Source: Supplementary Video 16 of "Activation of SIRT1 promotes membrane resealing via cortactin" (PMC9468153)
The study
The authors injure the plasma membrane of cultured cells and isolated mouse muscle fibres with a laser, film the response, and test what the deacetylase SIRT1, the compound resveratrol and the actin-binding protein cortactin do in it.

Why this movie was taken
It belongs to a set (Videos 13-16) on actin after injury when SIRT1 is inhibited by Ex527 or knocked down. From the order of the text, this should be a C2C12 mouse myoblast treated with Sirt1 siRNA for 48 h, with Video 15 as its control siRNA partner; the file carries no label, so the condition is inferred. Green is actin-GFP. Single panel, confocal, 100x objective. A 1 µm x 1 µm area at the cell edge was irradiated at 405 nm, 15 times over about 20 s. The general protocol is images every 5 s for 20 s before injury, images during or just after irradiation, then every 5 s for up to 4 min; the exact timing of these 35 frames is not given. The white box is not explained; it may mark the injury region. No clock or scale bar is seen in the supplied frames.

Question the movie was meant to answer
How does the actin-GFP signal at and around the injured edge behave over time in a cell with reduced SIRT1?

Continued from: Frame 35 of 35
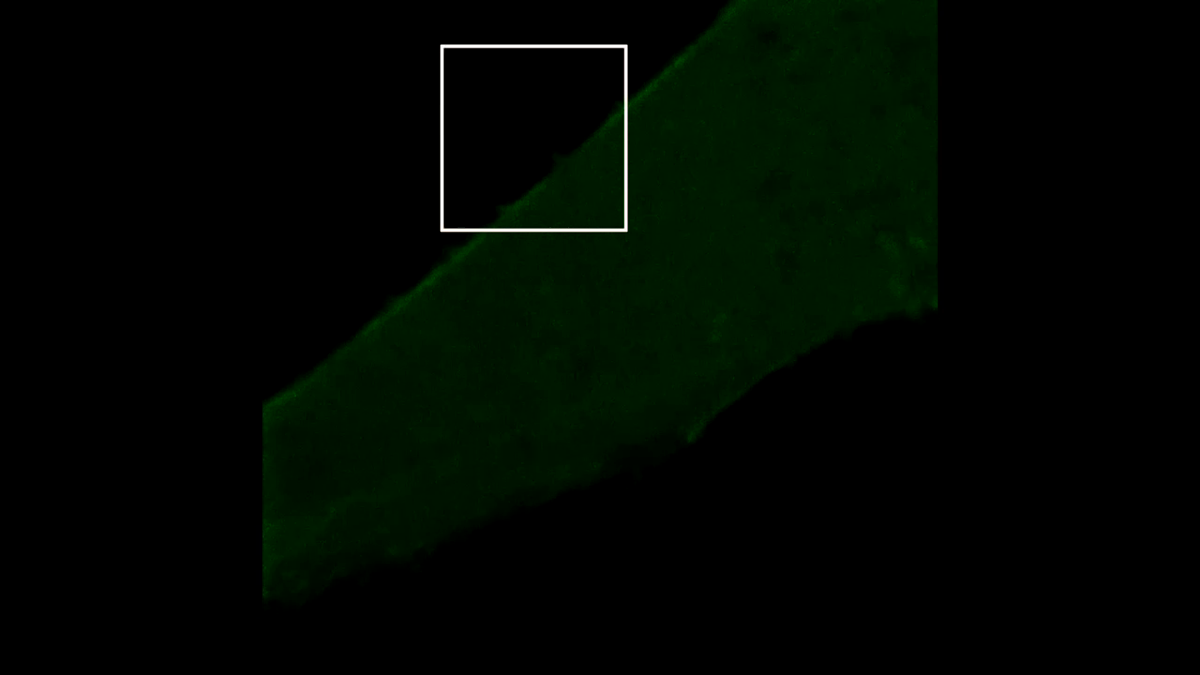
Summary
The cell's cortical actin supports its plasma membrane. In other cells, injury triggers local actin clearing and then new assembly around the wound (PMC8509258), which cortactin can promote by stabilising branched filaments. This is probably a SIRT1-depleted C2C12 myoblast. Its cortical cable is continuous at frames 1–2 and interrupted in the box by frame 3, where the edge looks slightly indented, the cytoplasm beneath is dim, and the whole cell loses roughly 10–20% of its signal. By frame 5 a low, dim bulge has filled the indentation and the dim zone has nearly recovered, while the cut ends barely recoil. Thereafter the cell makes brief actin patches. One merges with intact cable beside the wound (frames 15–17), dims from 18 and is almost gone at 22. Another sits beneath the gap and is brightest around 26; a neighbouring patch reaches the edge beside one cut end at 31–32 and is lost by 34. A faint rim forms along the gap in mid-movie and fades again, leaving at frame 35 only a thin rim near one cut end. If frames are 5 s apart, which is not confirmed, frames 3–35 span about 160 s.

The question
Largely answered for this cell. After injury it loses actin-GFP from the wounded edge (frame 3) and builds no lasting cap there through frame 35. The nearby build-ups (frames 15–17, 23–27 and 28–33) are transient, and only the last touches the wounded edge. Measured above the cytoplasm, the rim in the gap reaches at most about a quarter of the neighbouring cable, around frame 24, and is indistinguishable from the cytoplasm at the end. The cable and cytoplasm dim overall, by about half from frame 2, probably largely through bleaching; these comparisons are within each frame, but very weak late recruitment could still be missed. The probable control cell (Video 15) also fails to rebuild its cable, and its gap even widens, but its rim rises to about a quarter of the neighbouring cable and mostly persists. The result fits poorer retention of actin with reduced SIRT1, but the difference is modest, and one cell each of inferred condition cannot show that SIRT1 is the cause. Membrane resealing cannot be judged from actin-GFP; dye entry after injury persisted with Sirt1 siRNA in earlier work (PMC6594621).

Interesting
1. The cable's cut ends hardly recoil: the gap keeps nearly the same length throughout, whereas in the probable control it lengthens by nearly half by frame 20. The cable may be anchored to membrane or substrate along its length, or carry little tension. The observation is fairly sure, the cause is not. Test by cutting with and without blebbistatin, while imaging adhesions and ezrin.

2. Many patches assemble and vanish within a few frames, sometimes passing actin to a neighbouring spot or relighting near the same place, and one shifts outward to the wound; a small central punctum instead lasts most of the movie. They could be actin on endocytic or repair vesicles, perhaps failing to stabilise. Turnover is clear, but a link to injury is doubtful because similar puncta preceded it. Test by imaging cortactin, clathrin and a lysosomal marker with actin, counting patches before and after injury, and blocking Arp2/3.

3. The opposite margin loses its knobs, mostly between frames 3 and 17, the long fibres seen at frame 1 become indistinct, and the cell's outline draws in slightly (about 6% of its visible area). This could be a cell-wide, calcium-driven actin rearrangement. Confidence is low, since the knobs were already dimming before injury and ordinary ruffling, bleaching or focus drift could explain it. Test with z-stacks, a calcium sensor, calcium-free medium and uninjured cells imaged identically.

